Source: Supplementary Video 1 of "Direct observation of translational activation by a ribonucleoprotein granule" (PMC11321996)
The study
The authors use single-molecule imaging to ask how translation of nanos mRNA is controlled in Drosophila oocytes and embryos, in relation to germ granules, the RNA-protein granules of the posterior cytoplasm (germplasm).

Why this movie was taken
It is part of testing the reporter at different stages. Stage 14 (mature) oocytes from Vasa-mApple/+; suntag-nanos, scFv-GFP/+ females were activated in vitro in hypotonic buffer (30% Robb's buffer) for 30 min, then mounted with the posterior pole stuck to the coverslip and imaged live by confocal microscopy (63x, Airyscan). Magenta is Vasa-mApple, marking germplasm. Green is scFv-GFP, an antibody fragment that binds the SunTag peptide encoded at the start of the nanos coding sequence; bright foci report SunTag peptides gathered on translating mRNA. Three panels: merge (left), Vasa-mApple (middle), scFv-GFP (right). The printed clock counts from the start of imaging, 0 to 25 min over 6 frames. Scale bar 10 µm.

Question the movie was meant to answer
What does the SunTag signal in the germplasm do over time after in vitro egg activation, if anything?

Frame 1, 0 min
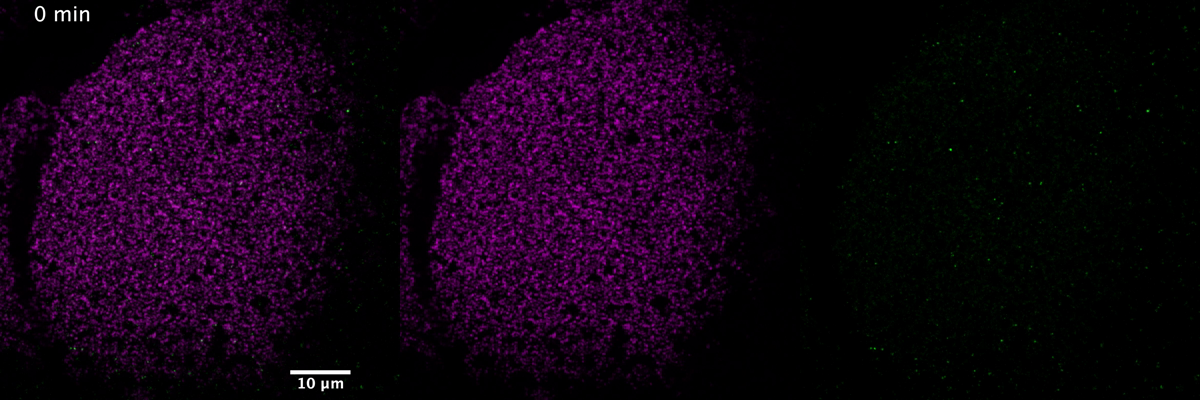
The posterior pole of a mature fly oocyte holds the germplasm, where germ granules built on Oskar and Vasa store maternal mRNAs, including nanos, for the future germ cells. From other work, only about 4% of nanos mRNA localises there (PMC4918342); the rest is repressed, by Glorund in late oocytes and by Smaug in embryos, while localised mRNA was thought to be translated again once it reaches the oocyte posterior (PMC9262583). Egg activation, normally triggered during ovulation by swelling and a calcium rise, completes meiosis and reshapes maternal translation; hypotonic buffer imitates it without fertilisation. Here, ribosomes translating suntag-nanos should display several SunTag peptides together, gathering scFv-GFP into a bright focus, so the movie asks whether activation brings germplasm nanos into translation.

At clock 0, already after 30 min in the buffer, the germplasm is well assembled: Vasa-mApple fills the posterior cortex with densely packed small granules, interrupted by gaps that are probably yolk or lipid droplets. nanos appears mostly untranslated, since scFv-GFP forms only sparse, mainly faint foci, about one clear focus per 100 µm². Most of these few foci sit on Vasa-rich spots more often than chance placement would give, which fits mRNA held in or beside granules. Others lie outside the Vasa-rich area. They could be unlocalised nanos mRNA escaping repression, or scFv-GFP clusters that are not translating.

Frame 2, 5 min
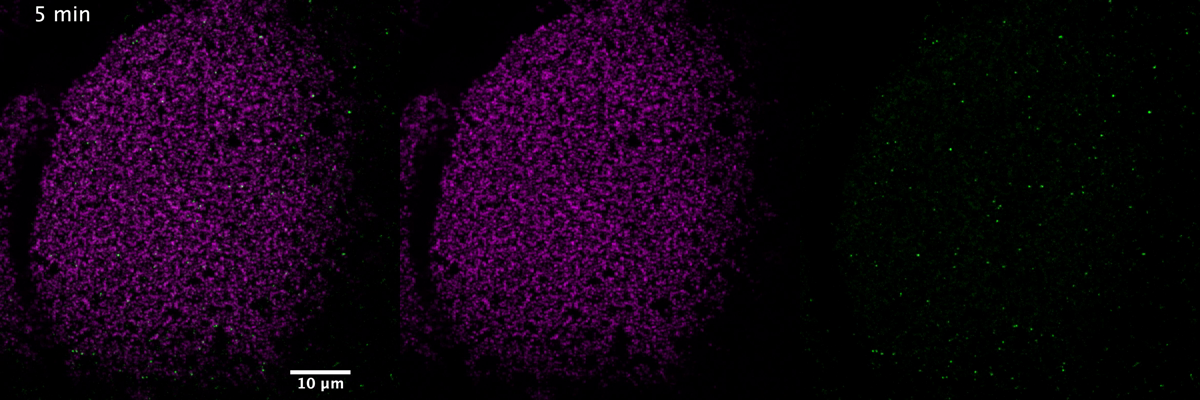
More suntag-nanos mRNAs in the germplasm are probably entering translation. Several scFv-GFP foci from clock 0 stay at the same sites and many brighten, while new ones appear between them, so foci within the Vasa-rich area become clearly more numerous. Ribosomes need a few minutes at typical elongation rates to cross a coding sequence this long, so five minutes is enough for newly recruited mRNAs to build up detectable nascent SunTag.

Foci that hold their place for minutes are unlikely to be freely diffusing released peptide. They better fit mRNAs anchored in the germplasm, although immobile scFv-GFP clusters remain possible. Vasa-mApple keeps its dense granule pattern and the same gaps, so the gain needs no visible rebuilding of the granules and is hard to explain by a large focus shift. Foci still mark only a small minority of granules, and some beyond the Vasa-rich area also brighten, so the rise may not be exclusive to germplasm.

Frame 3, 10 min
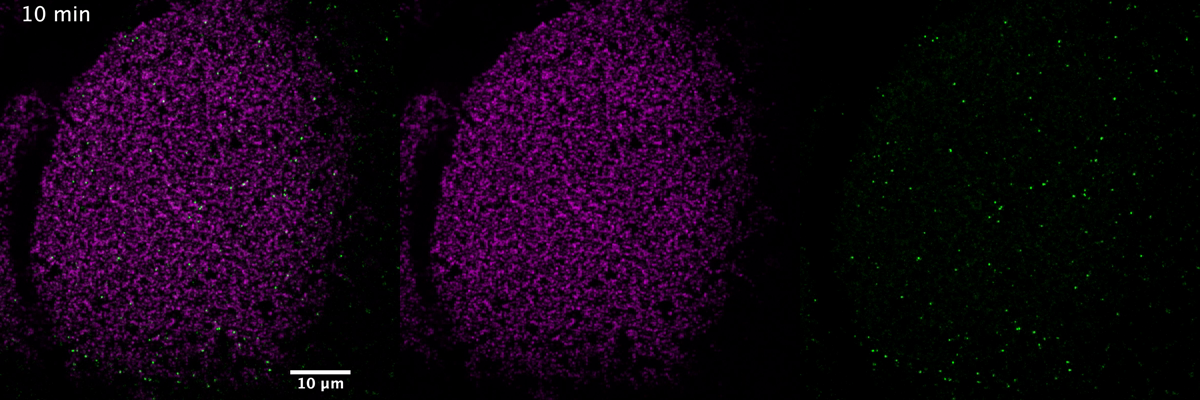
Translation of suntag-nanos in the germplasm probably keeps rising, partly because more ribosomes load at sites already active. Much of the gain comes from foci that were faint at 5 min and are now clearly brighter at nearly the same positions among the Vasa granules, joined by a smaller number of apparently new foci. Since nanos mRNAs are known to cluster inside germ granules, a brightening focus could equally reflect neighbouring transcripts switching on within one granule.

Some bright foci have persisted across successive frames, probably longer than a single ribosome takes to cross the coding sequence. If they are translation sites, initiation must be repeating on these mRNAs; stable scFv-GFP clusters could also persist, though they would not readily explain the growing signal. Vasa-mApple keeps its dense granular pattern, so germ granules show no visible dissolution as the signal increases. Most granules still lack a detectable focus, and foci outside the Vasa-rich area remain.

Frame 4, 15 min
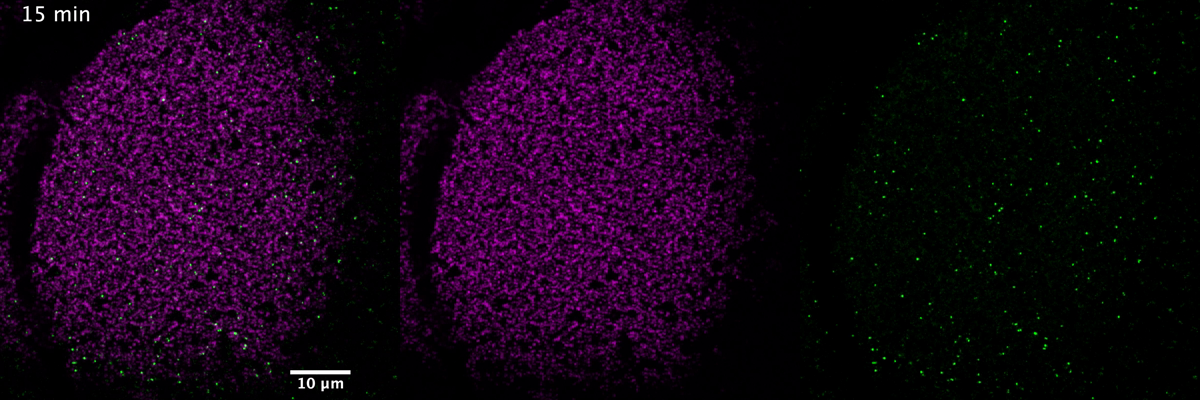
Recruitment of germplasm nanos into translation probably continues, and it looks gradual and unsynchronised rather than like a single switch. Most bright scFv-GFP foci from 10 min are still at nearly the same sites, while more faint sites cross into clear visibility between them, notably along both flanks and toward the lower edge of the Vasa-rich area. This spread of onset times suggests that each mRNA or granule escapes repression individually after the common activation stimulus. From other work, Glorund contributes to nanos repression in late oocytes and Oskar counters repression in germplasm; which step is limiting here cannot be seen.

Foci also increase where Vasa fades at the margin. These could be sparse or out-of-plane germplasm at the curved cortex, or unlocalised mRNA, so restriction to granules remains unproven. Vasa-mApple granules shift slightly but keep their density and larger gaps, so the granule population remains assembled as the signal rises.

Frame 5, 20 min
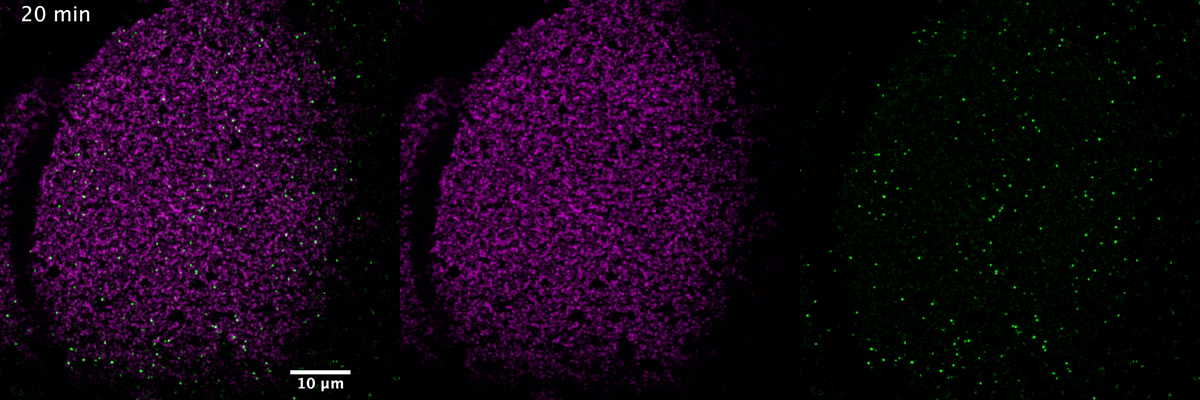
The translating nanos population in the germplasm is still growing, and the growth now lies mainly in the interior. The summed signal of scFv-GFP foci rises there by about 40%, one of its larger gains, while near the border of the Vasa-rich area it rises only about 15%. Most bright foci from 15 min, roughly nine in ten, remain at nearly the same places, faint sites become clear between them, and a few foci are lost. If the foci are polysomes, the early responders keep initiating while slower mRNAs still join. The border may have fewer repressed mRNAs left to recruit, having gained strongly in the previous interval, although a small change in how the curved cortex meets the optical section could shift the balance between border and interior.

Foci beyond the Vasa-rich area also keep increasing, so the rise is not a property of germplasm alone. The diffuse scFv-GFP signal does not fall, which argues against depletion of the antibody fragment.

Vasa-mApple granules shuffle locally and small spaces between them change, while the germplasm border and larger gaps hold. Granules therefore appear loosely mobile within a cortex that stays anchored, and they show no visible loss as translation probably persists. Most still carry no detectable focus.

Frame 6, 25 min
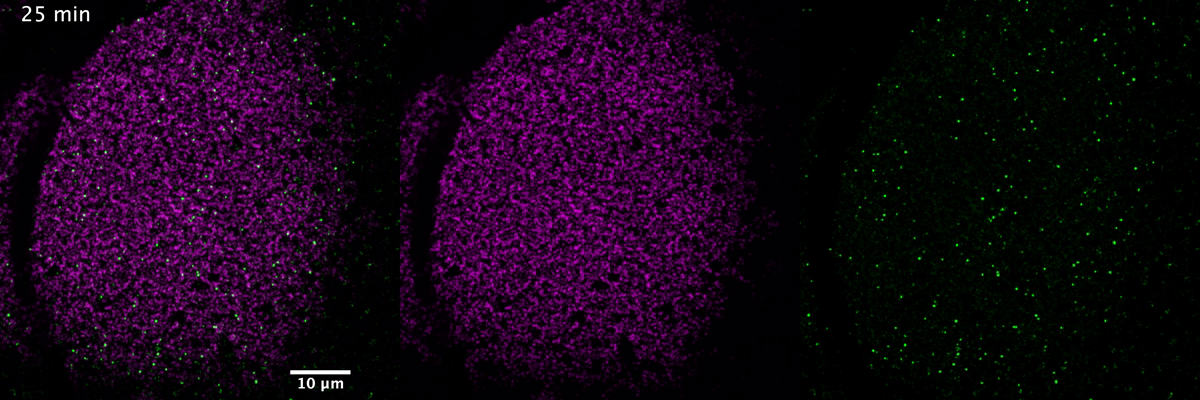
Germplasm suntag-nanos translation now appears close to a plateau, with some sites strengthening while others weaken. Many scFv-GFP foci keep nearly the same positions, including closely spaced groups among the Vasa granules. Several faint foci brighten, while others, including some near the lower margin, dim or disappear, so the number of clear foci changes little. This turnover could mean that individual mRNAs initiate in bursts or pause, although small movements through the thin optical section would look the same.

Vasa-mApple granules still pack the posterior cortex, and most lack a detectable focus. Over the full 25 min, activated germplasm gained SunTag foci without visible granule disassembly and without fertilisation. The gain came well after the buffer was applied, which fits gradual relief of repression after activation. Blocking translation with puromycin would test whether the foci are polysomes, and an unactivated oocyte would test whether activation causes the rise.

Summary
In the mature oocyte, germplasm at the posterior cortex stores nanos mRNA in Vasa-containing germ granules, mostly untranslated. Egg activation changes maternal translation, and here hypotonic buffer supplied the stimulus without fertilisation. At 0 min, after 30 min in buffer, densely packed Vasa granules accompany only sparse scFv-GFP foci, so little suntag-nanos appears to be translated. By 5 min clear foci have more than doubled and existing ones brighten. Through 20 min faint sites strengthen and new ones join them, as expected if mRNAs or granules escape repression at different times and then load more ribosomes. The border of the germplasm gains strongly until 15 min, the interior until 20 min. From 20 to 25 min the signal comes close to a plateau, with some sites strengthening while others fade. Most foci keep nearly the same positions from one frame to the next, which fits repeated initiation on anchored mRNAs. Foci lie on Vasa-rich spots more often than chance. Vasa granules shift locally but stay densely packed, so the rise requires no visible granule disassembly. Oskar probably helps relieve repression, as known from other work, but no regulator is seen here.

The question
The SunTag signal in the germplasm rises after in vitro activation. Clear foci increase about sixfold to sevenfold, from roughly one per 100 µm² at 0 min to about six at 25 min, with most of the gain before 20 min. Vasa-mApple brightens by less than a fifth over the same time, so a change of focus alone cannot explain it. The movie answers the question clearly for the direction of change in this oocyte. It answers only partly whether activation switches on nanos translation: the first 30 min in buffer were not filmed, no unactivated oocyte is shown, and puromycin was not used here. In the paper's bleaching movies, scFv-GFP foci in germplasm and soma recover within about two minutes, which fits renewed translation better than inert clusters, though those samples need not be at this stage. Foci also increase at and beyond the Vasa margin, so germplasm restriction is not established.

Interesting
1. Sites switch on at different times, and most granules never show a focus; at 25 min only about 3% of resolved Vasa peaks have a clear one. Repression may be lifted granule by granule, or many granules may lack suntag-nanos. Confidence is high for the pattern, low for the cause. Single-molecule FISH for suntag with scFv-GFP would give the translating fraction.

2. Foci rise by a similar factor where Vasa is sparse or absent, although they stay less dense beside the germplasm than inside it. About half of the foci in the Vasa-poor area next to the germplasm have little or no Vasa at their site. Activation may briefly relieve repression of unlocalised nanos before Smaug accumulates, since smaug mRNA is itself repressed in mature oocytes and released at activation (PMC4988829). Sparse germplasm or scFv-GFP clusters could account for some. Confidence is high that they increase, low on cause. Z-stacks with FISH, puromycin, and mutants lacking Smaug or Glorund would help.

3. Vasa granules keep the same grain and number while foci multiply, so translation seems to start without granule growth or fusion. This agrees with other work in embryos, where fusion of cytoplasmic germ granules was not observed (PMC6191285). Confidence is moderate, because changes below the resolution would be missed. Super-resolution imaging of Vasa with nanos FISH before and after activation would test whether the mRNA moves within the granule.

